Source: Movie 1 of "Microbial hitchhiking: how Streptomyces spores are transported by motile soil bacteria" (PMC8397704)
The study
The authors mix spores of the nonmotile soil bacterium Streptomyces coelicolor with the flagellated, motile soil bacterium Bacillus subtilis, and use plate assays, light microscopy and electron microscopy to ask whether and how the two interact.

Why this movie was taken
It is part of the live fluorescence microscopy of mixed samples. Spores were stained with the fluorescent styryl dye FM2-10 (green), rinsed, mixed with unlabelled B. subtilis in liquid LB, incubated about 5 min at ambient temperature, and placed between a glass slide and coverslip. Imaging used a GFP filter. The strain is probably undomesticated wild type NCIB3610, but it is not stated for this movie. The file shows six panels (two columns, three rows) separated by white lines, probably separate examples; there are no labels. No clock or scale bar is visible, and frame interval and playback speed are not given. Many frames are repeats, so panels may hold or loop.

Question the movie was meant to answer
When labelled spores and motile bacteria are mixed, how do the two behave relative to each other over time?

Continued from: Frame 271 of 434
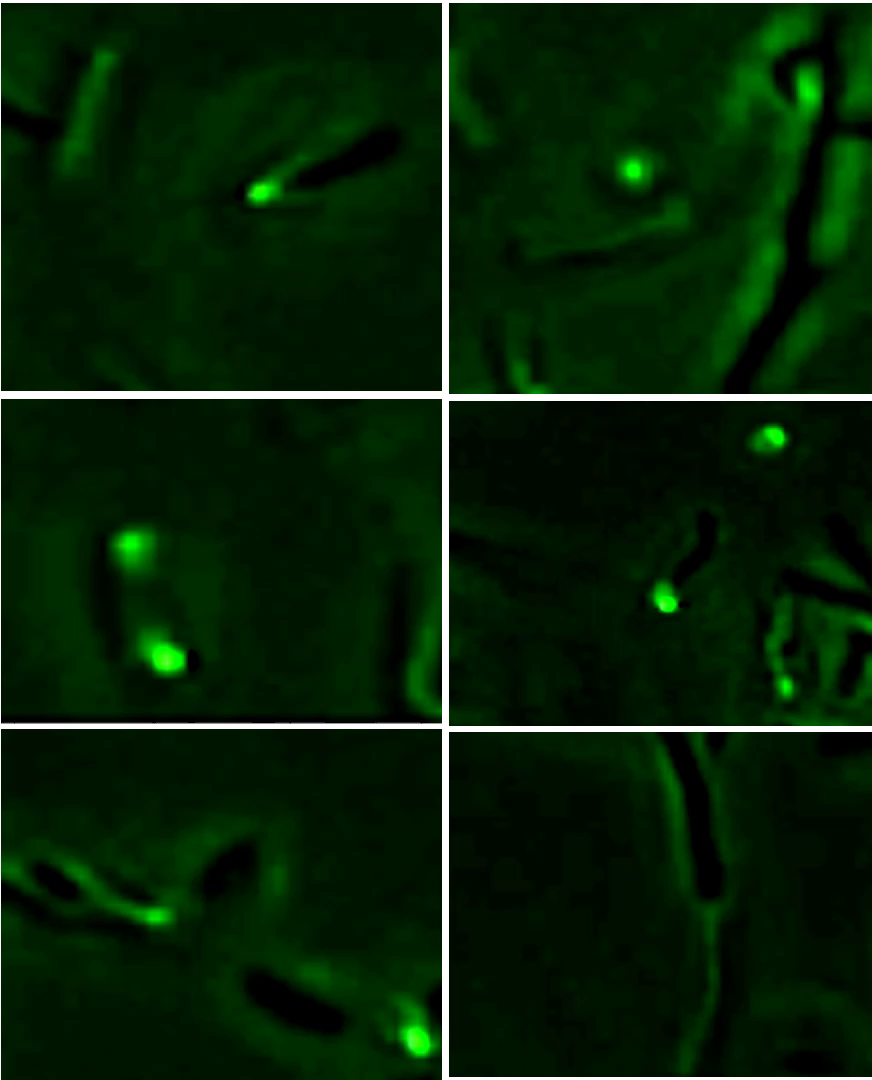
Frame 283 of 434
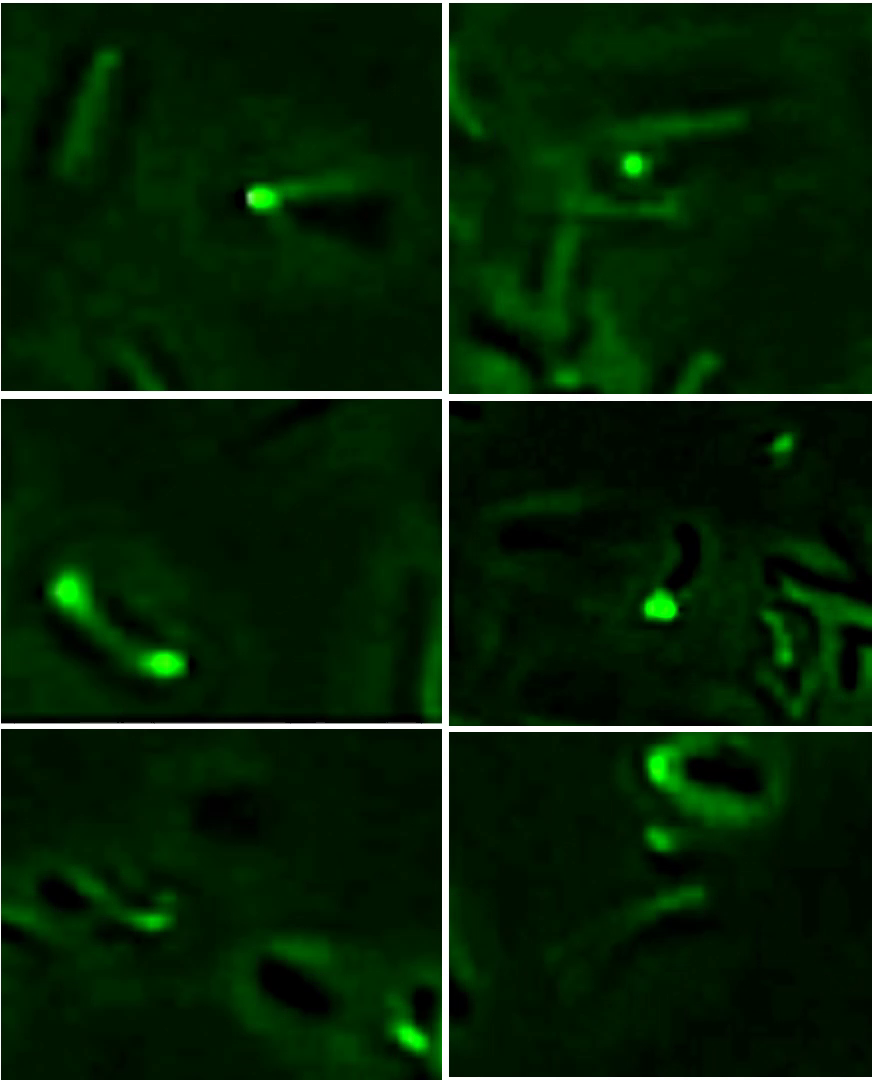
Only two examples are now adding new behaviour, and in both the resident rod stays in place while neighbours come and go. The middle-right rod turns slightly counterclockwise, and its bright pole shifts by about half a spore's width with it and looks rounder, so rod and bright body remain together as they tilt. The lower-left rod barely turns and stays on its anchor as the uncoiled neighbour moves off and another free rod drifts away below. Its anchored end now tapers without a distinct bright body, so whether it still holds a spore is uncertain.

The upper-right and lower-right panels restart from their opening pictures, joining the upper-left and middle-left ones. The rod that suddenly lies across the upper-right spore and the bright bodies that appear in the lower-right panel are therefore the earlier scenes again, not new arrivals, and the fate of the faded lower-right end is not recorded.

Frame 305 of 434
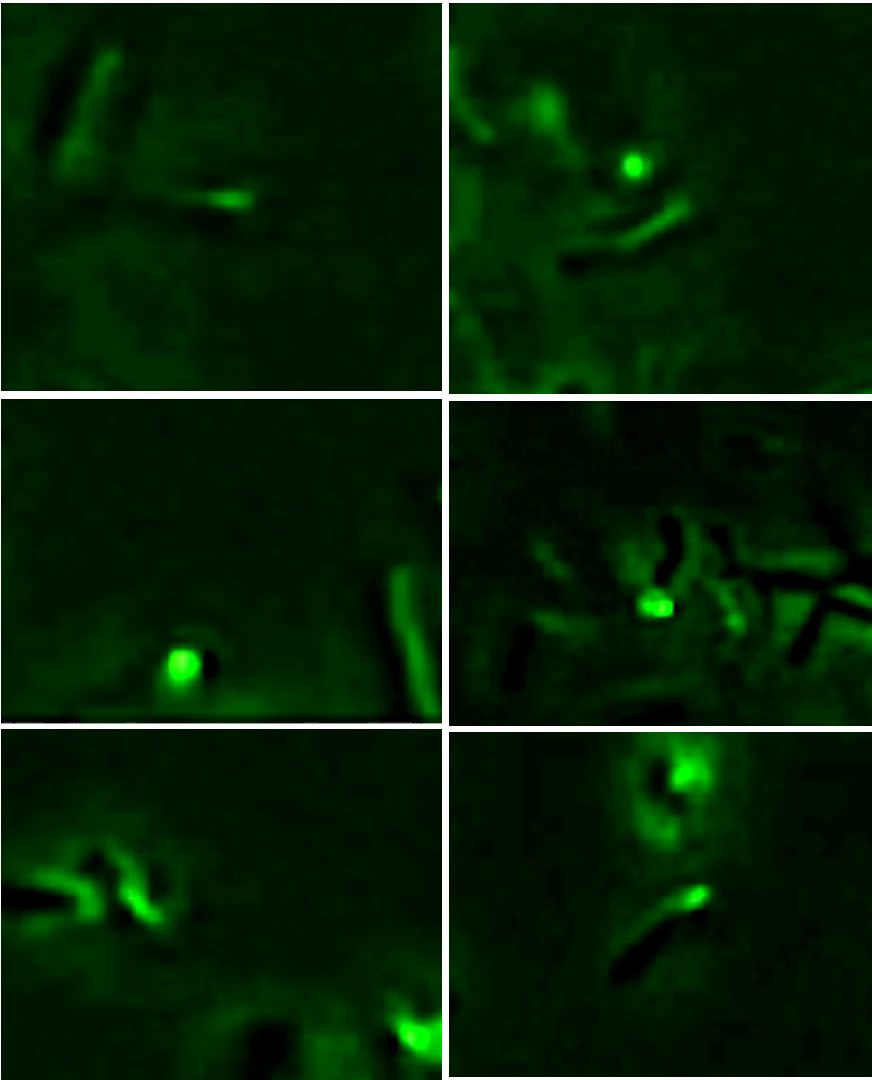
The middle-right rod keeps its bright pole through new contacts, which supports a bond that ordinary collisions do not break. A streak-like cell touches the bright body from one side and is gone soon after, leaving the pair in place. A raft of joined rods that had been drifting in from the edge also draws up close beside the pair without displacing it. The bright body itself begins to look elongated, perhaps because it is more than one spore.

The lower-left rod turns about 40 degrees clockwise around its anchored end while another rod comes to lie alongside. No compact bright body can be separated at that end now, so this looks the same as a bare pole stuck to glass; a spore out of focus cannot be excluded.

The other four panels repeat earlier pictures. The middle-left spore passing out of view is the same event already seen near the beginning, and says nothing new about detachment.

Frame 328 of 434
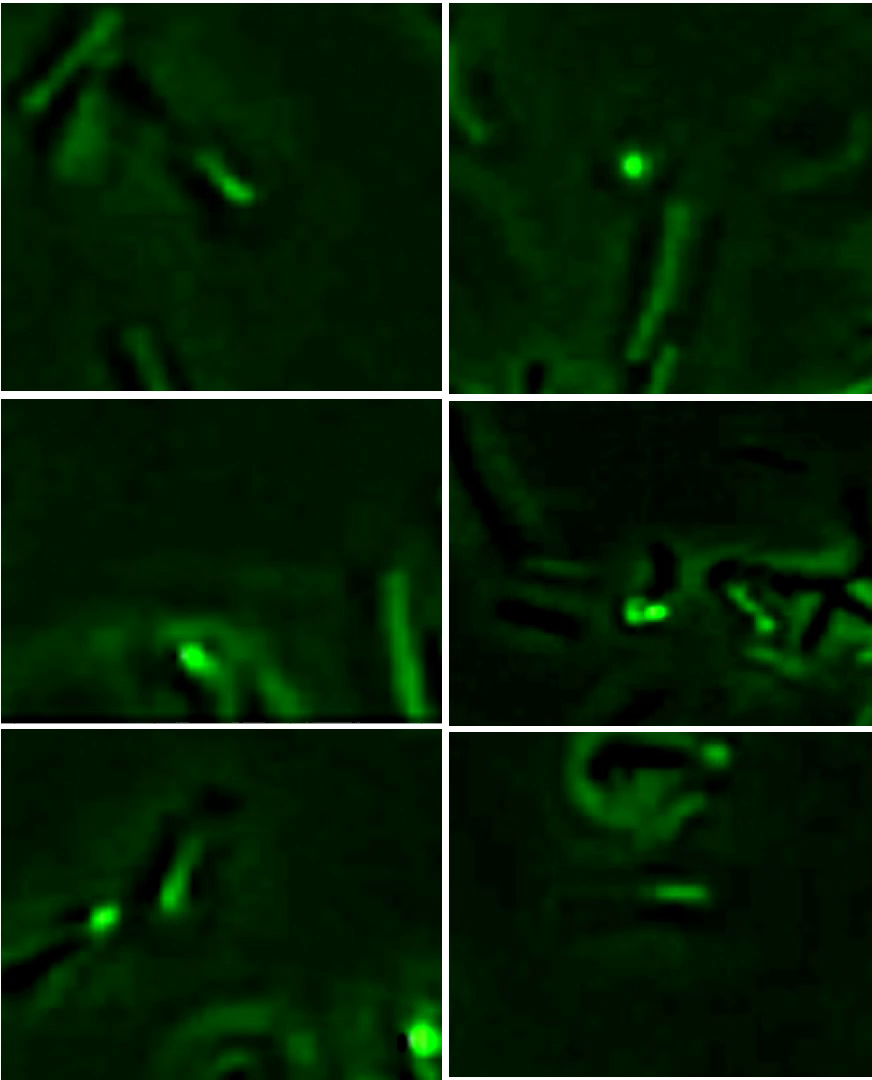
The middle-right contact resolves into two FM2-10-bright bodies at the pole of the bent rod, perhaps a pair of spores that have not separated, which is common in chain-forming spores. The rod stays upright above them and does not let go while the raft of joined rods presses close.

The lower-left rod turns about 55 degrees clockwise around its anchored end, passing through upright. A neighbouring rod beside it now shows a compact bright point at its own pole, and the point keeps to that pole as the neighbour swings away. This could be a second rod bearing a spore, although only two pictures show it and a tilted bright pole would look similar.

The remaining four panels are replaying their first scenes, so the swinging upper-right rod, the arched middle-left cell body and the rocking lower-right rod repeat what was already described.

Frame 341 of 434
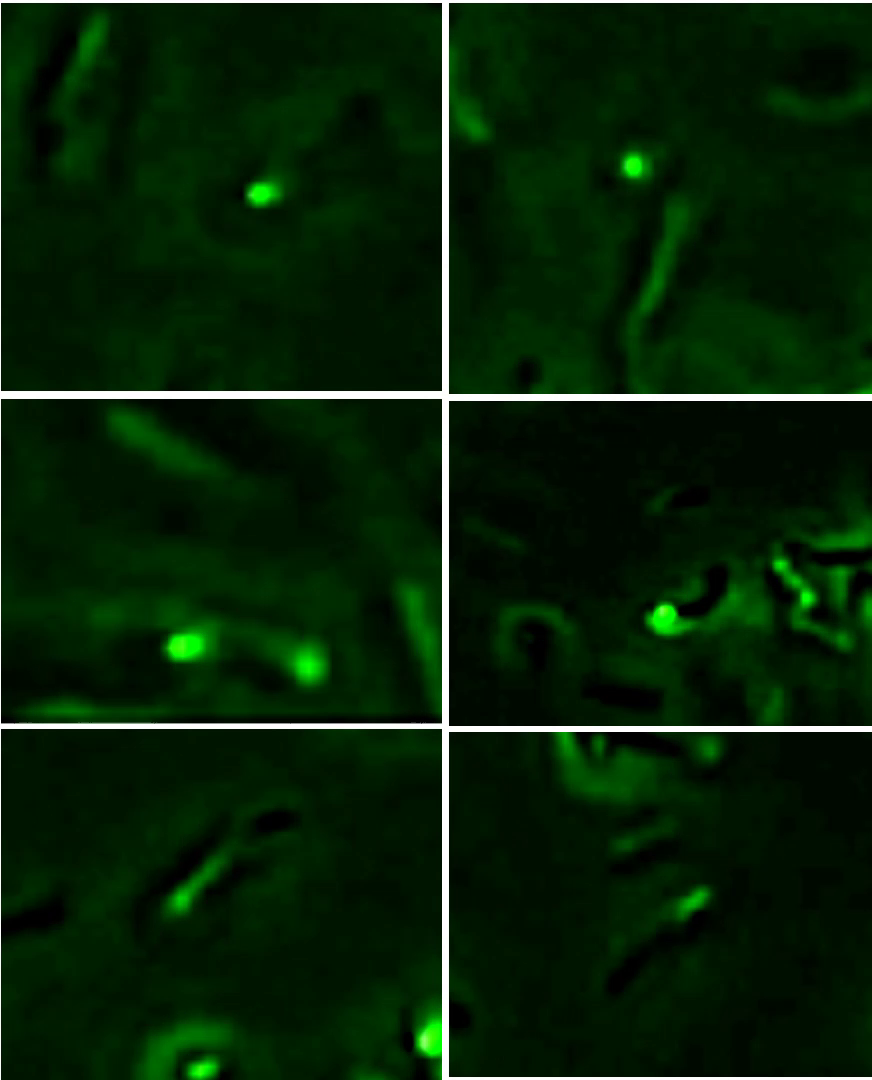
The middle-right rod and its bright bodies now move as one unit, the best new evidence for attachment in this stretch. The rod swings about 40 degrees clockwise while its two bright bodies shift by more than a spore's width, first away from the neighbouring raft and then back, and merge in projection. Separate spores merely lying nearby would not be expected to follow the rod's pole, so the group has probably rolled together on a yielding anchor. Pushing by the crowded raft may contribute as well as the rod's own flagella.

The lower-left rod turns about 20 degrees clockwise, its anchored end still without a distinct spore. The neighbour's bright pole is no longer seen, so that rod has moved off or lost focus, and whether it took a spore with it is unknown.

The other panels repeat earlier pictures: the middle-left spore that seems to come back is its first return shown again, not a second survival of the joint.

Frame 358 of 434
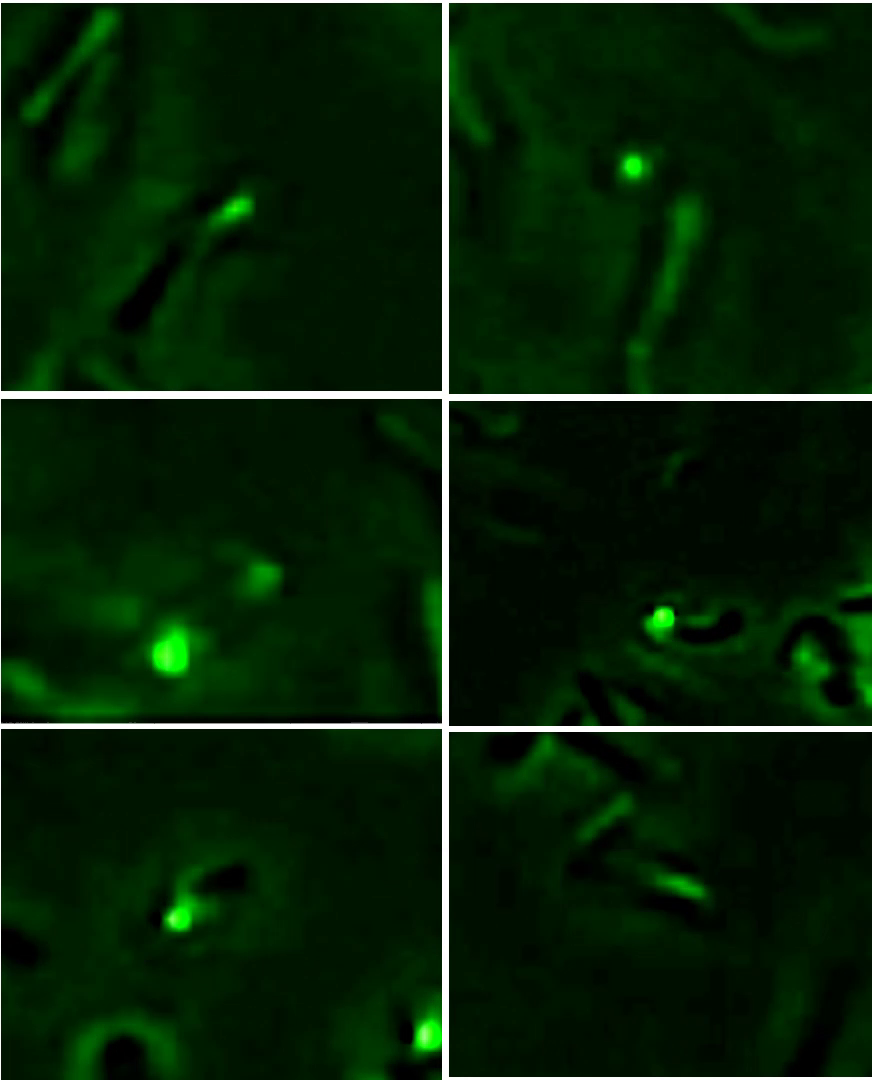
The middle-right rod goes on turning clockwise, by about 35 degrees, until it lies nearly level beside the raft of joined rods. Its bright pole stays attached and now shows as one compact body with a dimmer lobe, so the second spore, if present, has probably rolled behind or out of focus. The rod has thus kept its bright pole through turns in both directions.

The lower-left rod foreshortens, and a compact bright point reappears at its anchored end. A spore coming back into focus would explain this, but a rod tipped toward end-on could also concentrate its light at that pole, so the retained spore stays probable rather than shown.

The other four panels are still repeating earlier pictures, so the middle-left spore rising around its pivot and the upper-left and lower-right swings are not additional events.

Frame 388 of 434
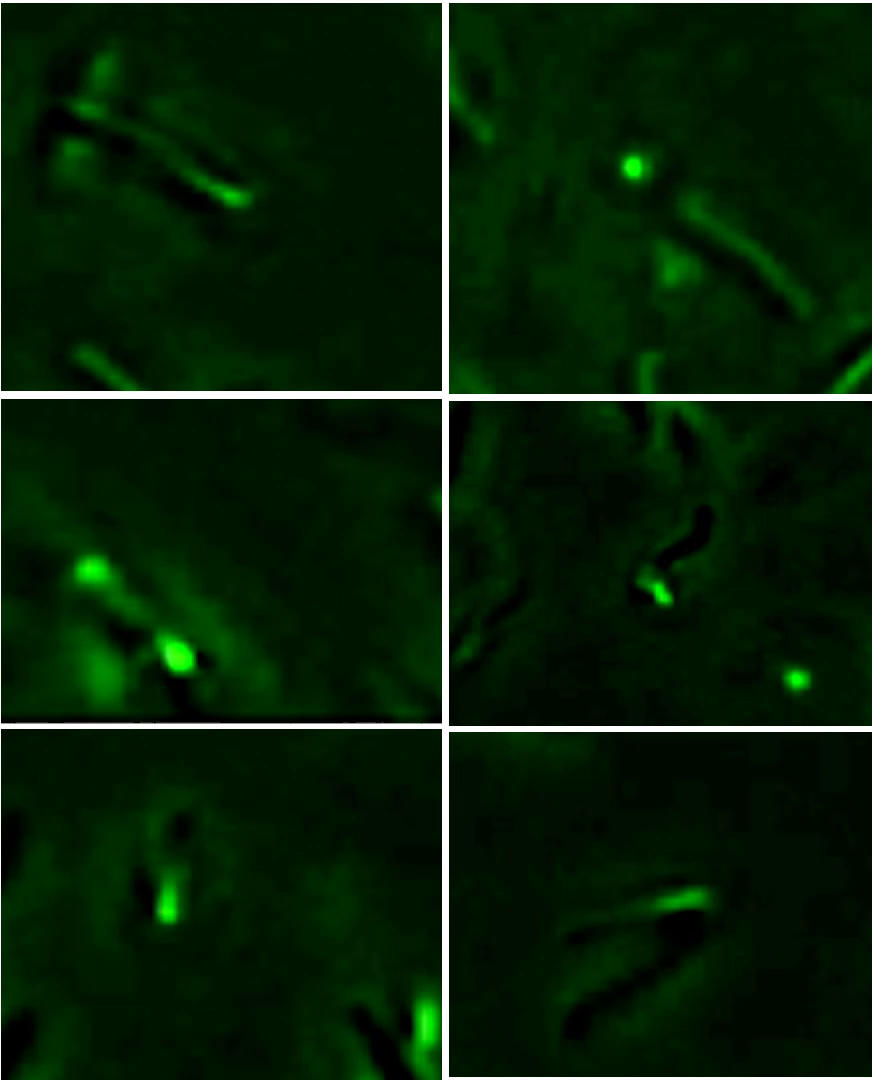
The lower-left rod, now the only example adding new behaviour, reverses its long clockwise trend. It first turns slightly further clockwise, then shortens to a bright blob, and lengthens again pointing upward, about 55 degrees back from where it had been. It probably tipped toward end-on and came down at a new angle while its anchored end held. A change in the direction of flagellar rotation could drive this, but tipping alone might also do it. The near end is compact and bright while the rod is tipped and tapers again afterwards, so its brightness depends partly on tilt.

The middle-right rod makes no further visible turn before its panel, too, returns to its first picture. The abrupt upright position and the isolated spore that appears near it belong to the opening scene, so they are not a counterclockwise swing or a new arrival. The remaining panels also repeat.

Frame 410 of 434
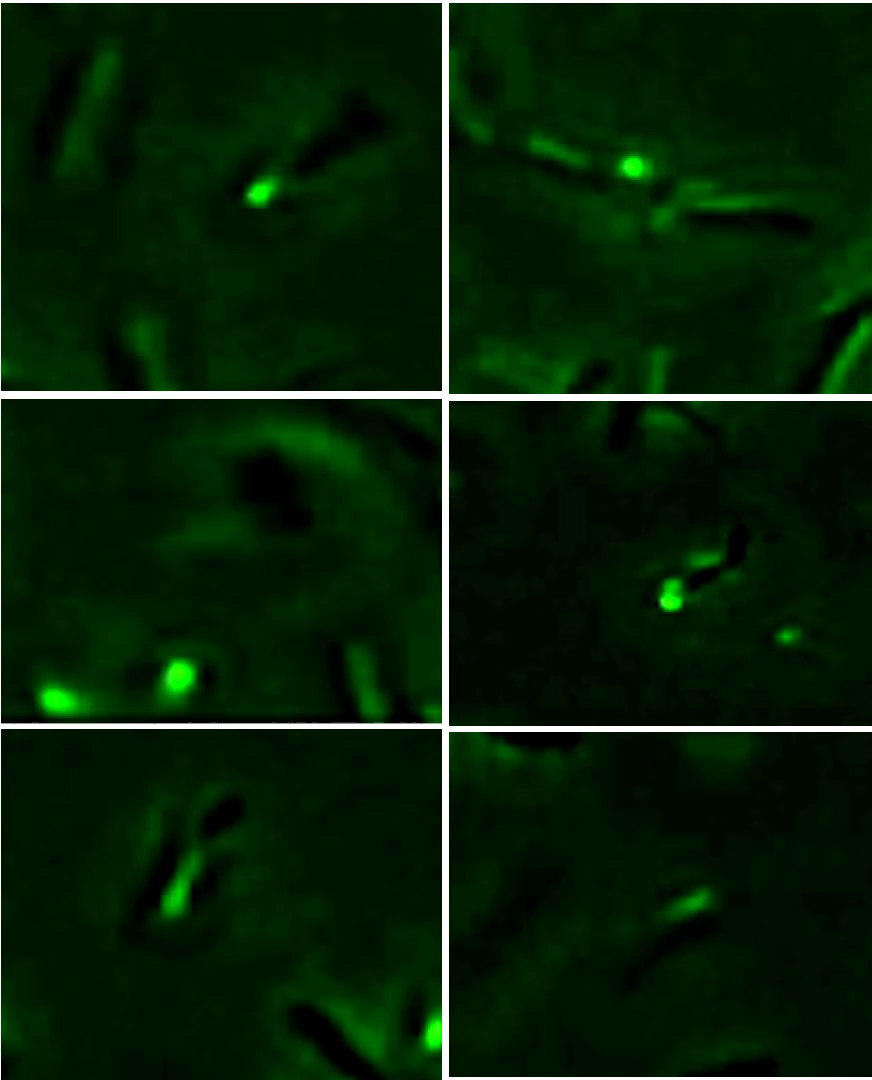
The lower-left rod resumes its clockwise turning, by about 20 degrees, with its near end still fixed at the same place, so the upward flip did not free it. The movement is slower than the earlier sweeps, with one step and then little change. No spore can be separated from the rod's bright near end while it lies side-on.

A compact bright body lying apart from it, toward the edge of the same panel, stays where it is as free rods arrive beside it and change position. That spore is probably stuck to the glass, and the passing rods show again that nearness does not create a lasting bond.

All five other panels are repeating earlier pictures. The middle-left pair keeping its spacing and the middle-right bright bodies moving with their rod are the same events as before, and should not be counted as independent support.

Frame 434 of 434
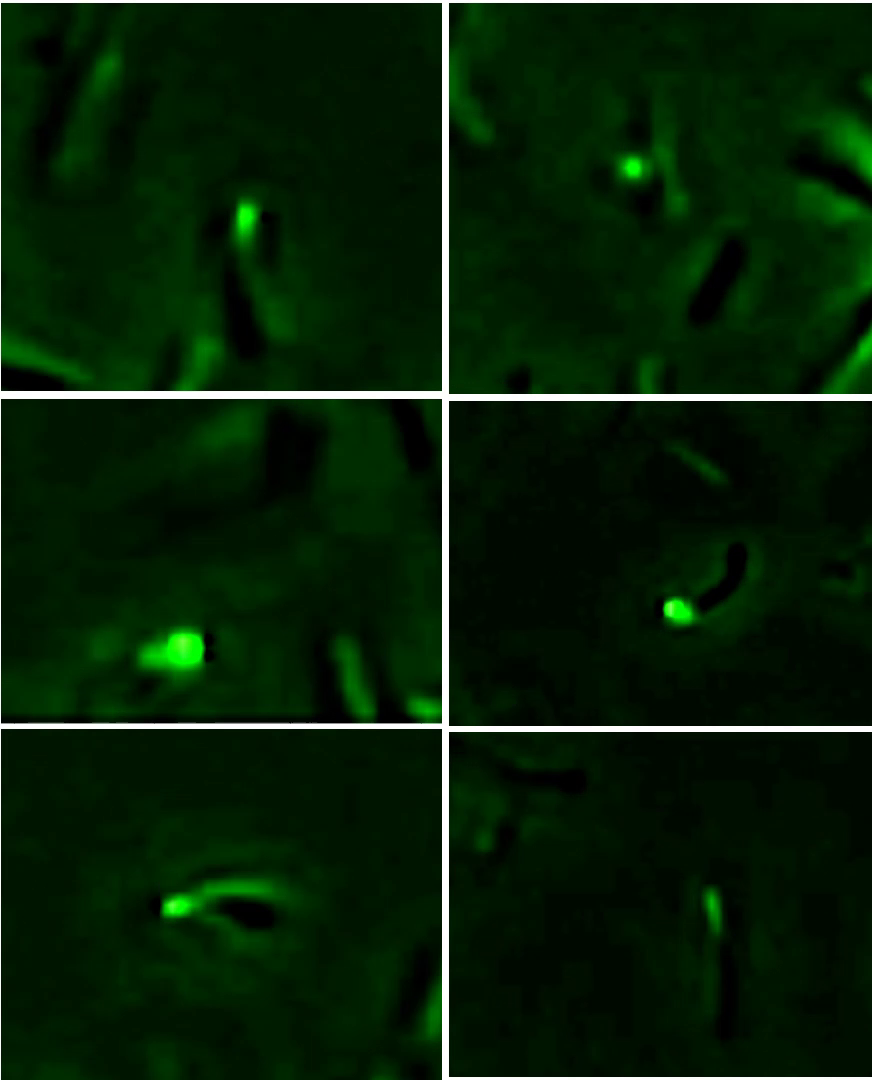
The lower-left rod turns about 25 degrees further clockwise, still held at the same end, and then its panel also returns to its first picture; the last change of angle is that restart, not a swing. Over its whole recorded run this rod went nearly once around, almost always clockwise, without leaving its anchor. Its bright pole was compact early on and whenever it tipped, but tapered when it lay side-on, so a held spore is likely without being proven.

The other panels show only repeated pictures here, so they add no final outcome: the movie does not show whether the middle-left joint eventually broke.

Overall, some spores probably adhere to rod poles firmly enough to withstand flagellar forces, and at least one was carried through wide arcs. Long-distance transport was not seen. Other rods were probably held by the glass and only overlapped spores by chance.

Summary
Motile *B. subtilis* rods probably hold some *S. coelicolor* spores at their poles. Because spores or poles are also stuck, probably to glass, flagellar work becomes pivoting rather than travel. The six panels are short clips that loop: upper-left and middle-left restart at frame 244, upper-right and lower-right at 274, middle-right at 373 and lower-left at 434, so only earlier frames count as evidence. The middle-left rod carried one spore around another for about two counterclockwise turns (frames 1–243). Their spacing stayed within about 6% of its mean whenever both were visible, and a bridging cell body showed in several pictures (37–54, 98–114, 228–243). The upper-left rod made nearly three clockwise turns, but its bright end circled an unseen anchor rather than staying still, so a spore there is uncertain. The bent middle-right rod turned counterclockwise to about 170, then clockwise, and kept one or two bright bodies at its pole that shifted with it (262, 314–347). The upper-right rod turned counterclockwise about twice around a pole fixed beside a spore that never moved (1–273). The lower-left rod went nearly once around clockwise with one reversal (374–391), and the lower-right rod pivoted around one end without a convincing spore.

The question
Partly answered. Some rods and spores stay associated and move together, whereas other encounters leave no bond. The best evidence is the middle-left pair keeping its spacing through two turns (1–243), supported by the middle-right rod and bright bodies moving together. The upper-right spore ignoring a rod that repeatedly crosses it shows that proximity is not attachment, and that rod shows that rotation alone is not proof either. Flow or stage movement is unlikely to explain the turning: the upper-left, middle-left and upper-right clips are simultaneous parts of one wider field (Movie S2), yet their rods turn in opposite directions while the upper-right spore stays still. The movie does not show long-distance transport, how often attachment occurs, how it forms or which molecules hold it. In Movie S2 the middle-left pair goes on turning briefly after its clip ends, then a neighbouring cell covers it and only one bright body stays clear, so how long the bond lasts is unknown. Without a clock, speeds cannot be given.

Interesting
1. The clearest contacts lie at rod poles, and one rod seems to hold a spore at each. In other work *B. subtilis* poles lack flagella (PMC12327844), so the pole surface itself could be sticky, filaments trailing past the pole could hold the spore, or side contacts could be harder to recognise. Confidence: moderate for polar contact, low for cause. Test: label rod membranes and flagella, then map many contacts, comparing flagella-less mutants and chaplin or rodlin mutant spores.

2. Rods keep a turning direction for long periods: upper-left clockwise, middle-left and upper-right counterclockwise, while middle-right reverses. Bundle thrust on an anchored pole, a single stuck flagellum turning the body, or the nearby glass could set direction, and motor switching could reverse it. Confidence: moderate for persistence, low for cause, since each clip has only about 28 to 50 distinct pictures. Test: high-speed imaging with labelled flagella, using motor-paralysed and switching-defective mutants.

3. The joints and anchors seem to yield: rods tip out of focus, and the middle-right bright bodies shift by more than a spore's width without parting from their rod (323–347). A flexible tether, such as a flagellum, or a loosely glued spore could explain this. Confidence: low to moderate. Test: three-dimensional imaging, non-stick glass and optical-trap pulling on attached spores.

